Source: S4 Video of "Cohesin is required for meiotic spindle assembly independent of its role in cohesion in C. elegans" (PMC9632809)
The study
The authors film meiosis in living, anaesthetised C. elegans hermaphrodites, inside the uterus, in mutants lacking some or all meiotic cohesin (the complex that holds sister chromatids together). They ask what chromosomes must provide for a spindle to be built without centrosomes.

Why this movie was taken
It shows one spo-11 rec-8 double mutant embryo through meiosis I and meiosis II. spo-11 mutants lack the DNA breaks that start recombination; rec-8 removes one cohesin subunit, while the related subunits COH-3/4 are still encoded. Earlier work reported that this mutant enters meiosis I with 24 separated sister chromatids, instead of six joined bivalents. Green is GFP::histone H2b (chromosomes); red is mKate::tubulin (microtubules). Single panel, spinning disk confocal, one focal plane with focus adjusted by hand, so not all chromatids are visible at once. No clock or scale bar is visible in the two frames seen; the methods give 15 s between image pairs for most movies, but the interval here is uncertain. Original pixel size 65 nm.

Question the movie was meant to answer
How are microtubules arranged around the chromatids in each of the two meiotic divisions, and what do the chromatids do?

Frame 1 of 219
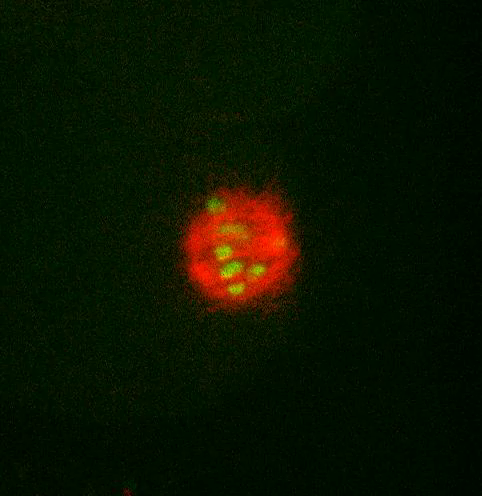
The oocyte of this spo-11 rec-8 worm is in meiosis I with a compact mass of microtubules surrounding scattered chromosomes. C. elegans oocytes have no centrosomes, so in wild type microtubules form around the chromosomes and are sorted into two poles by motors and crosslinkers. The chromosomes, six bivalents joined by crossovers and cohesin, then line up between the poles. Two rounds of segregation follow, each discarding one set into a polar body.

Here SPO-11 breaks, and therefore crossovers, are missing, and so is REC-8. In fixed germ cells of this mutant COH-3/4 cohesin still loads at normal levels, but without breaks it does not hold sisters together, and they lie apart in about 90% of late oocyte nuclei (PMC4174578). The experiment therefore separates two roles of cohesin: joining sisters, and simply being on the chromatin.

In this frame mKate::tubulin fills a roughly round, ragged-edged volume with uneven density and no focused poles. About six or seven H2b-labelled bodies lie apart within it, one at its margin, and they form no metaphase plate. Several are elongated, and most of those point roughly the same way, which could reflect a spindle axis. The mass is about 7 to 8 µm across if the original pixel scale was kept, the size of a wild-type metaphase spindle (8 µm, PMC10775986), so assembly is probably well advanced, although a spindle viewed end-on could also look round. A single focal plane cannot give the full count, and the larger bodies may be neighbouring chromatids that overlap.

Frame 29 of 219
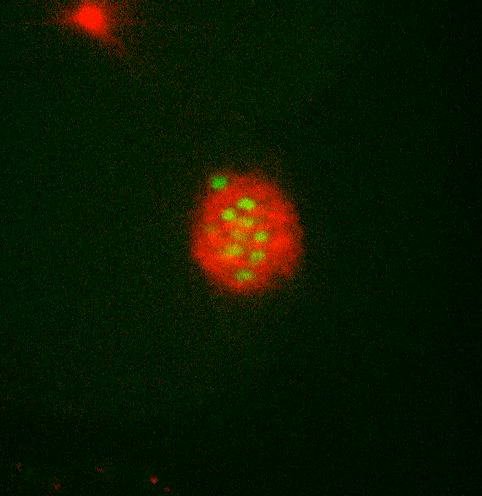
The spindle holds a rounded, roughly barrel-like form without clearly focused poles, and its chromosomes stay dispersed instead of gathering into a metaphase plate. Its size stays nearly constant, as in wild type, where the metaphase spindle keeps a steady length for about 7 min before anaphase-promoting complex activity shortens it (PMC10775986). Microtubules are plentiful, with denser bundles running between the chromosomes.

The H2b bodies are not randomly oriented. Most are elongated, about one and a half times as long as wide, and their long axes cluster around one direction through the interval. That suggests the microtubules already impose a common axis on the chromosomes, so the spindle is probably bipolar with broad, unfocused poles and an outline too round to show it.

About nine or ten small H2b bodies now share one plane, more than six bivalents could supply. That supports separated chromosomes but cannot by itself distinguish 24 chromatids from 12 univalents, and refocusing may explain the higher count. One body repeatedly appears at the spindle margin, probably poorly captured by microtubules. No anaphase separation is visible.

The bright tubulin focus with radiating fibres that has entered the field is well away from this spindle, probably a centrosome in a neighbouring, older embryo.

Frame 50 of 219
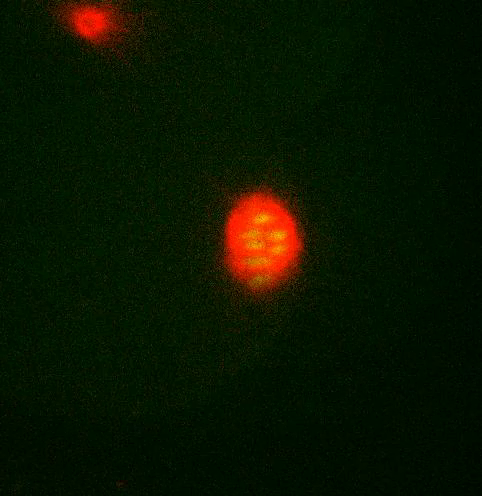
The spindle is contracting and concentrating its microtubules, while its chromosomes stretch out along the direction they already shared. It narrows by just over a quarter in one direction and by less than a fifth in the other, slowly at first and about twice as fast over the last ten frames, as mKate::tubulin becomes denser and smoother. In wild type, similar shortening follows activation of the anaphase-promoting complex, before segregation (PMC10775986), so this is probably the approach to anaphase I. Refocusing or rotation could contribute.

The H2b bodies become more elongated, from about one and a half to nearly two times as long as wide. They lie parallel to the spindle's short dimension in a loose stack across it, some side by side. Because the spindle shortens along the same direction that the chromosomes point, this is the likely pole-to-pole axis, with opposing pulls stretching the chromosomes along it, although neighbouring chromatids overlapping could also look stretched. Focused poles are not visible and two separating sets are not yet clear. The marginal body, last seen about six frames ago, has left this plane or joined the others.

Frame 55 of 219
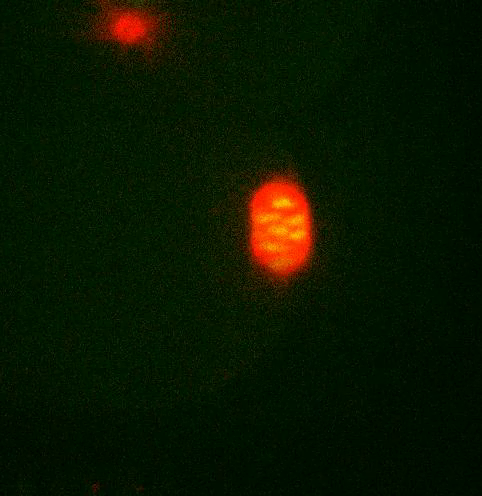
The spindle keeps shortening along its probable pole-to-pole axis. It loses nearly a fifth of its extent in that direction, steadily rather than in one step, while its length across that axis barely changes. Its two broad faces become flatter and mKate::tubulin stays dense, which strengthens the case for a bipolar spindle with broad poles approaching anaphase I.

About eight H2b bodies remain in this plane, still elongated along the short axis. They are staggered, some nearer one broad face and some nearer the other, with one or two between. This would fit separated chromatids finding positions without a sister to balance the opposite pull, but unpaired univalents off the midplane could look similar. No widening gap divides them into two sets, so segregation is not established. H2b looks brighter, from compaction or better focus. A momentary shift of all the chromosomes beyond one face was embryo movement between channel exposures, not their expulsion.

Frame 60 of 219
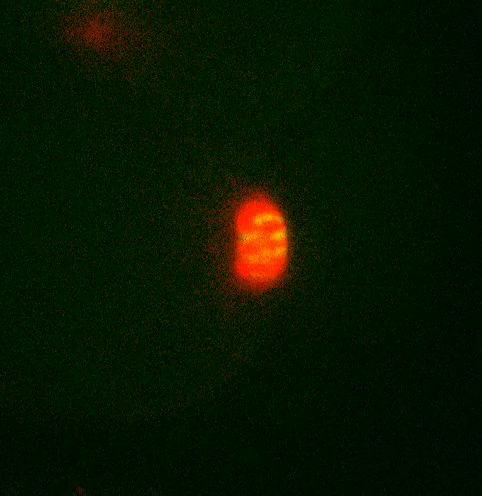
The spindle continues to shorten along its probable pole-to-pole axis, losing roughly another eighth, while its perpendicular extent changes little. Chromosomes now lie closer to the broad poles: several H2b bodies sit against or near one face and one lies at the opposite face, with a microtubule-filled gap between two bodies at the same level. Those two are hardly farther apart than before, so the poles have probably drawn in toward the chromosomes more than the chromosomes have moved apart. In wild-type C. elegans, anaphase A likewise accompanies spindle shortening.

This strengthens the case for early anaphase I, but the split is local and uneven. Dimmer bodies still bridge the middle elsewhere, and no two complete sets have formed. Separated chromatids, each held by only one pole, could divide this unevenly, although chromatids outside this plane are uncounted. Embryo drift between channel exposures may exaggerate the crowding at one face.

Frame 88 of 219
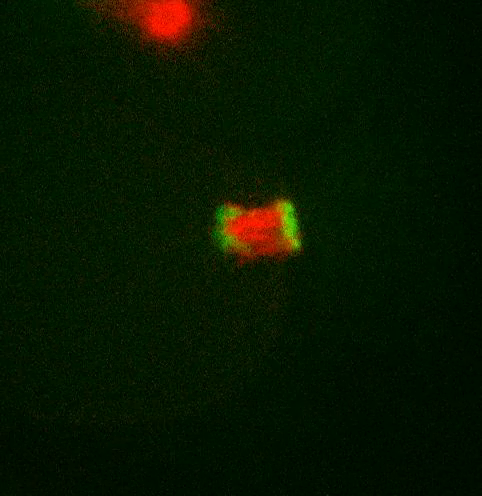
Anaphase I is now unmistakable: the spindle has separated its chromosomes into two groups. The H2b bodies first collected at both broad faces, then moved apart to nearly twice their early separation before levelling off over about the last eight frames. Meanwhile the spindle narrowed across its axis and became longer than it is wide, which confirms functional bipolarity.

The separation is not clean. Chromatin bridged the middle early on, and one body lingered near a flank between the groups before joining the inner group. The outer group is now a compact, flat plate, but the inner one is C-shaped: arms of H2b trail from its edges along both flanks of the midzone, well into the gap. These are probably lagging chromatids, as might be expected when chromatids without a partner are not held under balanced tension, though chromatin lying at different depths could look similar.

mKate::tubulin has largely gone from outside the chromosomes and lies between them, lately as lengthwise bundles. This matches wild-type anaphase B, in which microtubules elongating between the chromosomes push them apart (PMC10775986).

Two groups do not prove equal shares, because the full chromatid count remains unseen. The brighter, flatter group probably faces the cortex, where a polar body could form, but no extrusion is visible yet.

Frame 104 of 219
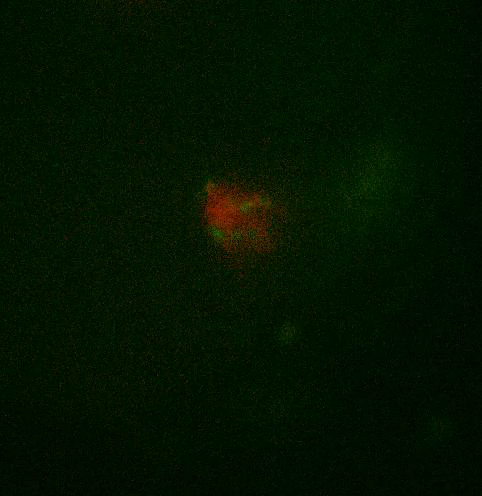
The oocyte finishes anaphase I and probably begins reorganising its retained chromosomes for meiosis II. Separation resumes after the earlier plateau, widening the gap between the two sets by roughly a third. Meanwhile the central microtubules are drawn from a broad block into one thin, waisted bundle. In wild type, the contractile ring of the forming polar body squeezes the midzone this way; no membrane marker shows the ring here, so scission is inferred.

The bundle then disappears, and a diffuse, ragged microtubule mass appears near the inner set. Several small H2b bodies lie scattered around and within it, no longer gathered into one set. This fits microtubules reassembling around chromatids that have come apart from one another. The other set is no longer distinguishable and has probably entered the polar body. A change of focal plane also dims everything, including the neighbouring centrosome, so weaker tubulin does not establish fewer microtubules, and the missing set may simply lie out of focus. No bipolar axis is visible yet.

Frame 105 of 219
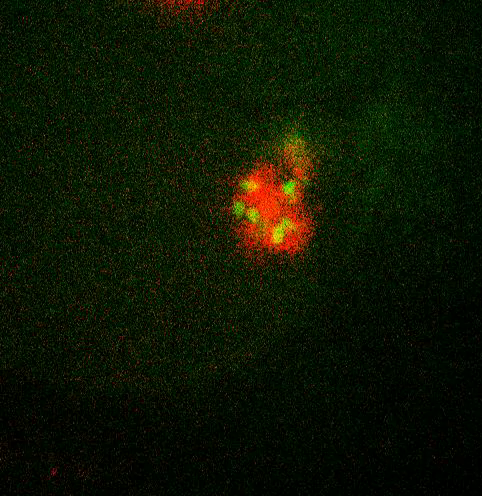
The oocyte is now clearly in early meiosis II, with a new microtubule mass around chromosomes that remain apart. mKate::tubulin fills a ragged, roughly rounded volume, densest between the chromosomes and extending past them, with neither poles nor a metaphase plate. Six or seven small H2b bodies lie through it in this plane, several near its margin. They resolve better than before, which supports separated chromatids, though the full count is still unseen.

The abrupt brightening in one frame says nothing about microtubule growth: the grain of the empty background triples at the same moment, so acquisition or display settings changed here. Time may also have been skipped, so brightness cannot be compared between the two divisions and the interval between them is uncertain.

A hazy patch of H2b and tubulin adjoins the mass. It is probably the first polar body, slightly out of focus, but could be stray chromatids. Wild-type separase cleaves cohesin at anaphase I; if it also removes residual COH-3/4 cohesin here, these chromatids may assemble a second spindle with less cohesin than the first. Lack of poles this early does not yet show failure.

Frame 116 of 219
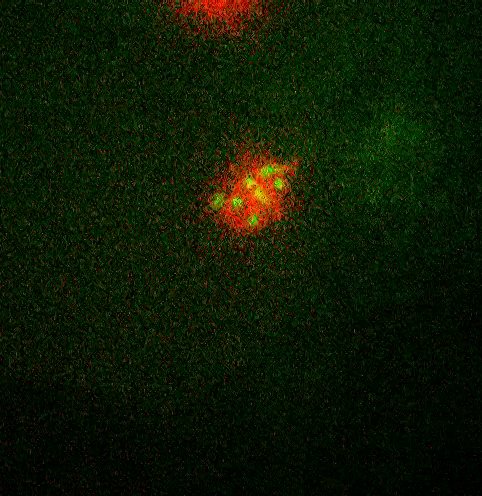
The oocyte keeps its meiosis II microtubules as a rounded, uneven mass around dispersed chromosomes, without visible progress toward two poles. mKate::tubulin still fills the spaces between chromosomes and frays at the edge. About seven small H2b bodies share the current plane, one at the outer margin, with no metaphase plate. Their apparent rearrangements accompany focus changes, so I cannot follow individual chromatids or call this congression, and the slightly smaller outline may be just another section.

This already differs from meiosis I. There the chromosomes pointed along one shared direction even while the spindle looked round; here elongated bodies point in essentially random directions. Chromatin therefore still supports microtubule assembly or retention, but nothing suggests a common axis acting on it. An end-on view could also hide an axis, and an early stage of assembly remains possible.

The neighbouring patch, when sharp, was a compact H2b cap with tubulin on the side facing the oocyte's mass. This strengthens its identity as the first polar body, carrying midzone remnants, over stray chromatids. Its later disappearance coincides with refocusing, so it was probably not lost.

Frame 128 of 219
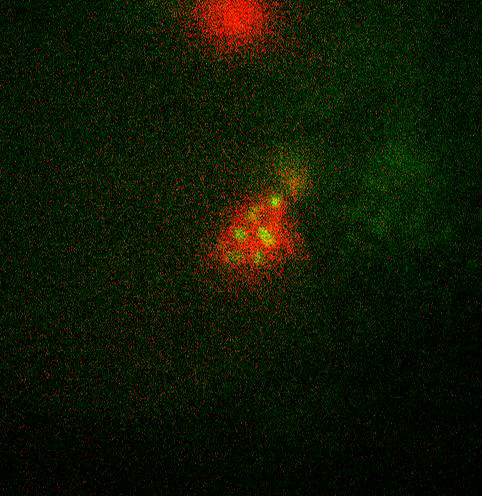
The oocyte sustains its meiosis II microtubule mass but still does not sort it into two poles. mKate::tubulin remains dense between the chromosomes and fades into a ragged edge. The outline turns from rounded to slightly angular and back as the focus and embryo shift, so no lasting axis emerges. About four to eight H2b bodies appear in any one plane, spread through the mass without a metaphase plate or shared orientation. Those that look elongated point in different directions and may be overlapping neighbours.

One small H2b body repeatedly sits just outside the densest tubulin, on the side facing the first polar body. It is probably a chromatid weakly held by microtubules, though it could be chromatin left near the polar body. The polar body itself returns to focus for one frame as a compact body of H2b and tubulin, clearly separate from the oocyte's mass, before blurring again. That confirms it had only left the focal plane.

Chromatin evidently can keep microtubules around it here without visible bipolar order. Failure is becoming more plausible, but delay or an end-on spindle remains possible.

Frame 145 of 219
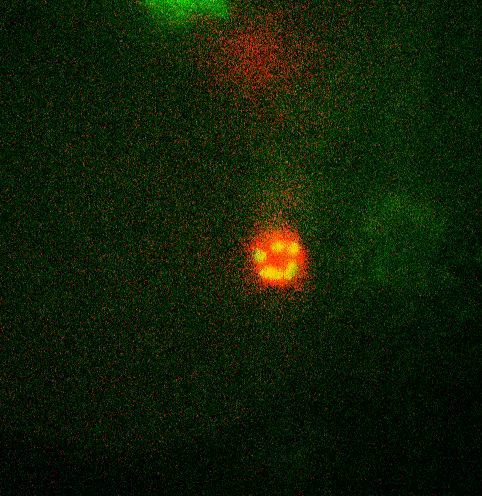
The oocyte is contracting its meiosis II microtubule mass into a small, dense ball without resolving two poles. mKate::tubulin loses about a third of its visible area, shrinking in both visible directions by roughly a fifth to a third, and its ragged edge smooths, gradually at first and most clearly in the last few frames. Before anaphase I, shortening occurred mainly along one axis; here the outline stays nearly round. This probably reflects the same cell-cycle switch toward anaphase, acting on a spindle that lacks an axis, although better focus may contribute to the brightness.

The H2b bodies, earlier spread throughout, now number about five, look larger, and lie around the periphery with microtubules filling the centre. Neighbouring chromatids have probably crowded together, and some may lie outside this plane. Their elongations share no clear direction, and no two sets separate. A bipolar spindle seen end-on could also give such a ring, so failed sorting is more likely but unproven. The chromatid beside the polar body is no longer distinct; it may have been drawn in or lost from focus.

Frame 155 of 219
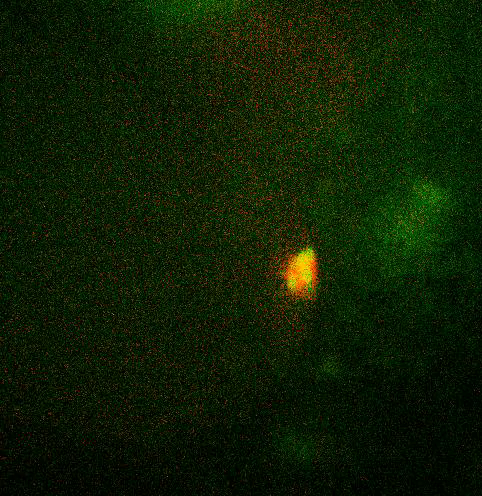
The oocyte continues to collapse its meiosis II microtubules, and its chromatids crowd into one mass instead of separating into two sets. Distinct H2b bodies remain, even as the plane shifts, until a little past midway. They then merge within about two frames, leaving a largely continuous H2b mass that fills most of the structure, with mKate::tubulin reduced to a thin, uneven rim and overlapping signal. Probably the anaphase switch is shrinking the microtubule array, but without two poles it draws chromatids together rather than apart.

The contraction is less even than before: the microtubule mass loses more than half its visible area, narrowing by about two fifths one way and a quarter the other. That could mean a late or oblique axis, rotation, or flattening against the cortex. No gap or central microtubule bundle like that of anaphase I appears, so failed segregation gains support. An end-on spindle with one set out of plane remains possible.

The first polar body briefly sharpens as a separate H2b patch with a tubulin focus, then leaves focus again, so its chromatin has not rejoined the oocyte's mass.

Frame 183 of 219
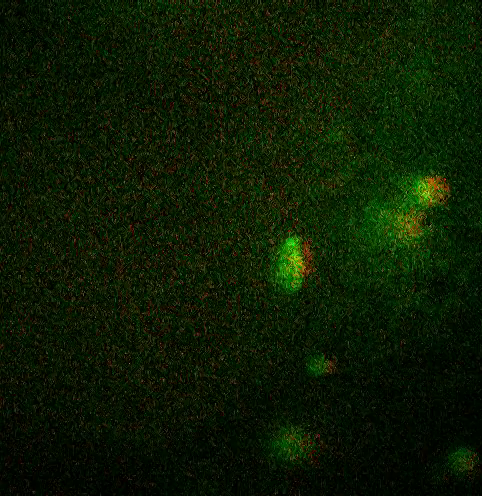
The oocyte is dismantling its meiosis II microtubules while its chromatids stay together in one mass, so anaphase II is probably being passed through without segregation. mKate::tubulin, still strong over and around the chromatin at first, fades to a weak signal. H2b persists as a single compact body, about a fifth longer and mostly slightly narrower, with one nearly straight side. That side may lie against the cortex, where collapsed chromatin flattens in the study's movie of the mutant lacking all these cohesins. No second set emerges and no central microtubule bundle forms, unlike in anaphase I. Probably the cell cycle continues toward meiotic exit although the chromatids lack a bipolar array to part them. Bleaching or defocus could exaggerate the tubulin loss, and a set outside this plane remains possible, though less likely after so long.

The tubulin now lying along one side of the chromatin is not a new pole: other bodies in the field show the same offset, as expected from movement between channel exposures. Those other bodies were already faintly present and sharpen with focus, so they are not newly separated chromatids. They carry signal in both channels and probably belong to the mother's tissue outside the embryo. No second polar body is visible.

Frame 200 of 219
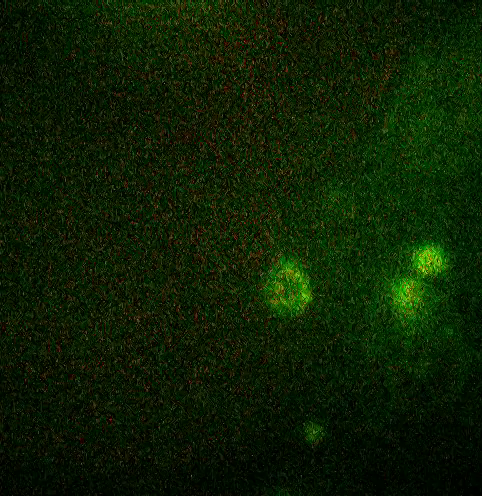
The oocyte is probably leaving meiosis and packaging its unsegregated chromatids into a single pronucleus. The compact, tapered H2b mass becomes a smoother oval and widens steadily, by half or more overall while hardly lengthening, and its centre dims to leave an uneven H2b rim. This fits chromatin decondensing and spreading along the inside of a new nuclear envelope as the nucleus swells, as happens after normal anaphase II. No envelope marker confirms this, and defocus could soften the outline, but a dim centre is not what defocus of a solid mass would give.

mKate::tubulin stays weak, with no spindle or midzone. Its lateral offset disappears, supporting embryo movement as the cause. One nucleus forming without any visible split strengthens the case that anaphase II failed while the cell cycle continued, in contrast to meiosis I.

The paired round bodies nearby sharpen and dim with focus. They are smooth and fill evenly in both channels, which chromatin alone would not do, so they are probably autofluorescent material in the mother's tissue and not polar bodies. The forming nucleus shifts past them by about its own width, so the embryo is probably sliding against its surroundings. No second polar body is seen forming.

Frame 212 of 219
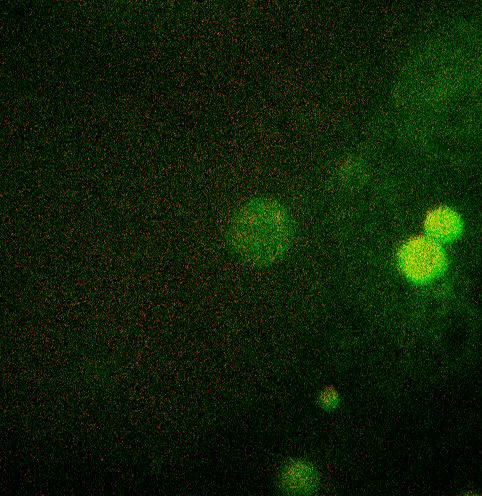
The embryo's retained chromatin now looks like a swelling pronucleus, so the exit from meiosis inferred earlier is well supported. Its H2b signal grows from an oval into a nearly circular disc, about 40% wider and a fifth longer. The uneven H2b rim gives way early to a dim, even signal across the whole disc. Growth continues fairly steadily despite refocusing and drift. Probably a new nuclear envelope is importing protein and expanding while the chromatin decondenses, diluting H2b through a larger volume. Defocus alone would not produce this rounded, fairly well-bounded outline.

mKate::tubulin shows no spindle or midzone around it. A single nucleus is what failed anaphase II would leave, with all the chromatids kept from meiosis I packaged together, although a normal anaphase II would also leave one.

The paired bodies sharpen into smooth, bright spheres as focus changes, still filled evenly in both channels. They stay the same pair, so they are not products of a late division. The pronucleus first continues to shift past them in the earlier direction, then turns back. A reversing movement fits an embryo rocking or sliding in the uterus better than directed pronuclear migration.

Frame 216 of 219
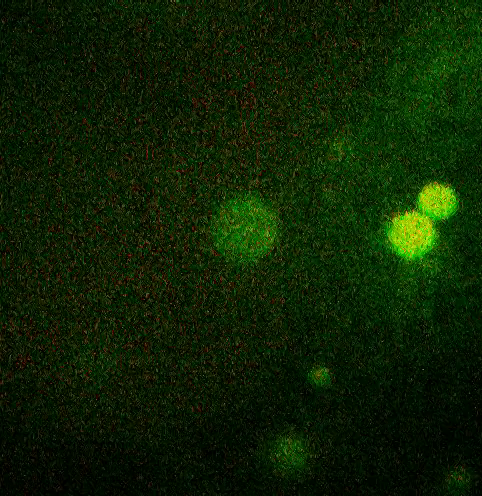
The embryo's pronucleus is no longer visibly swelling. Its dim, even H2b disc keeps nearly the same diameter, so expansion has slowed, or four frames are too few to show it. The nucleus goes on shifting relative to the bright paired bodies, by about a third of its own diameter. The paired bodies keep their arrangement with the smaller bodies while drifting together, so drift of the whole field cannot account for this movement.

The shift continues the return movement already under way, after an earlier displacement the other way. That to-and-fro makes it most likely that the whole embryo is moving past its neighbours in the uterus. Cytoplasmic flow or an early start to migration remains possible; in wild type, the maternal pronucleus later travels along microtubules to meet the sperm pronucleus. mKate::tubulin shows no array that would identify a motor-driven path, and no sperm pronucleus can be identified.

The chromatin remains one nucleus with no spindle, which fits completed meiotic exit without adding new evidence about how anaphase II failed.

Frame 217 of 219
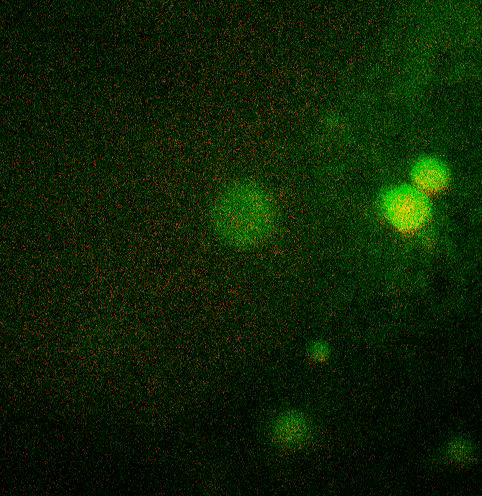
The embryo's pronucleus keeps its size and even, dim H2b disc, and continues to change position relative to the other bodies. Everything drifts the same way in this one step, but the pronucleus moves only about half as far as the paired spheres, leaving a net shift of roughly a fifth of its diameter. A rigid drift would have moved them equally. Because the spheres probably lie in the mother's tissue and the movement continues the earlier to-and-fro, the embryo sliding past that tissue is the simplest reading. Cytoplasmic flow or early migration remains possible.

mKate::tubulin shows no aster or array around the pronucleus. The second signal displaced to one side of the spheres reflects movement between channel exposures, not polarised microtubules. Nothing here changes the reading of a completed meiotic exit.

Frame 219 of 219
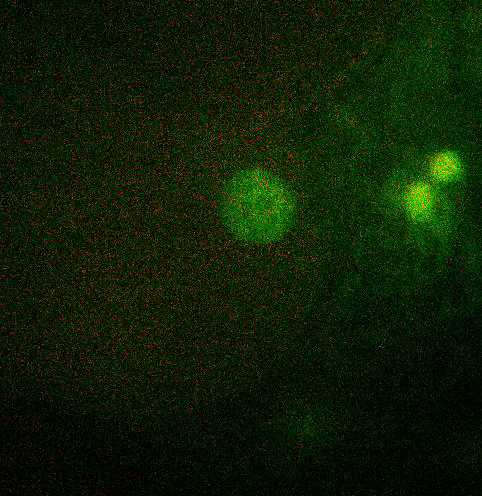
The embryo ends the movie with its retained chromatin in one round, interphase-like pronucleus, consistent with meiotic exit without a visible anaphase II. The H2b disc becomes sharper and about 10% wider, mostly in the first step, as the paired spheres dim and the smaller bodies vanish. That points to a focal plane nearer the nucleus's middle rather than a burst of swelling. In this better view H2b is spread through the nucleus with only fine mottling, so the chromatids are decondensed and no longer individually visible.

The pronucleus and paired spheres now keep nearly the same spacing, so nothing supports directed pronuclear migration. Diffuse mKate::tubulin, probably unassembled tubulin in the embryo's cytoplasm, surrounds the pronucleus.

Overall, meiosis I built a working bipolar spindle, with chromosomes sharing one direction long before they separated, while meiosis II gathered microtubules around randomly oriented chromatids without visibly separating them. Loss of remaining COH-3/4 cohesin at anaphase I could explain this difference. The study's movie of the mutant lacking all these cohesins fits, because there the mass collapses without separating in two successive rounds; cohesin itself is not labelled here.

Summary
C. elegans oocytes build spindles without centrosomes: microtubules gather around chromatin and must be sorted into two poles. There is no clock; 15 s per frame, if it applies, makes the movie about 55 min. Acquisition or display settings change abruptly between frames 104 and 105, where time may be missing, so later times are least certain.

In meiosis I (frames 1–104, about 0–26 min), the oocyte holds scattered chromosomes in a rounded microtubule mass. The chromosomes already share one direction, and a bipolar axis becomes plain as the spindle shortens along it around frames 50–60 (12–15 min). By frame 80 (20 min) two chromosome groups have separated, with microtubules between them and some chromatin trailing from the inner group. One set probably enters the polar body by frame 104.

In meiosis II, microtubules reassemble around dispersed chromatids (frame 105) but show no lasting poles, and the chromatids point in all directions. The mass contracts by frame 145 and its chromatin merges by frame 153, roughly 10 to 12 min after frame 105. Microtubules fade by frame 183, leaving one chromatin body that swells into an apparent pronucleus (frames 184–219). The cell cycle evidently continued without visible segregation.

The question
The movie answers partly: clearly for meiosis I, less so for meiosis II. In meiosis I, microtubules form a broad-poled bipolar spindle, and chromosomes aligned along its axis separate into two groups without first forming a tight plate (frames 1–104, clearest at 60 and 88). In meiosis II, microtubules form an uneven mass around and between dispersed, randomly oriented chromatids, then shrink as chromatids crowd together without visible anaphase (frames 105–183).

The study's other movies frame this contrast. The control separates chromosomes in both divisions, while the mutant lacking REC-8 and COH-3/4 collapses its mass in two successive rounds without separating them. In spo-11 rec-8 germ cells COH-3/4 still loads on chromosomes but does not hold sisters together (PMC4174578). Chromosome-bound COH-3/4, lost at anaphase I, would therefore explain a bipolar first spindle and a disordered second. One focal plane cannot confirm 24 chromatids or equal shares, or fully exclude an end-on second spindle; cohesin is unlabelled and one embryo cannot establish cause.

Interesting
1. The meiosis II microtubule mass contracts without visible poles (frames 128–155). The anaphase switch may shrink microtubule arrays independently of bipolar order. Moderately sure, since focus changes contribute, but the mutant lacking all these cohesins contracts similarly. Volumetric imaging, with and without anaphase-promoting complex depletion, would test this.

2. Scattered meiosis II chromatids merge and appear to form one nucleus, with no obvious micronuclei (frames 145–219). Contracting microtubules may gather chromatids before envelope formation, or chromatin may cluster by itself. The single nucleus is fairly secure in this plane; the mechanism is a guess. Labelling the envelope and depolymerising microtubules before contraction would separate these explanations.

3. Meiosis I chromosomes separate, plateau at frames 80–90, then move about 30% farther apart as the midzone narrows (frames 91–96). Midzone pushing and later polar body constriction could be distinct steps. Low to moderate confidence, because tilt or refocusing could mimic a pause. Tracking chromosomes in 3D with a cortical ring marker, then blocking ring constriction, would test whether the second step needs it.

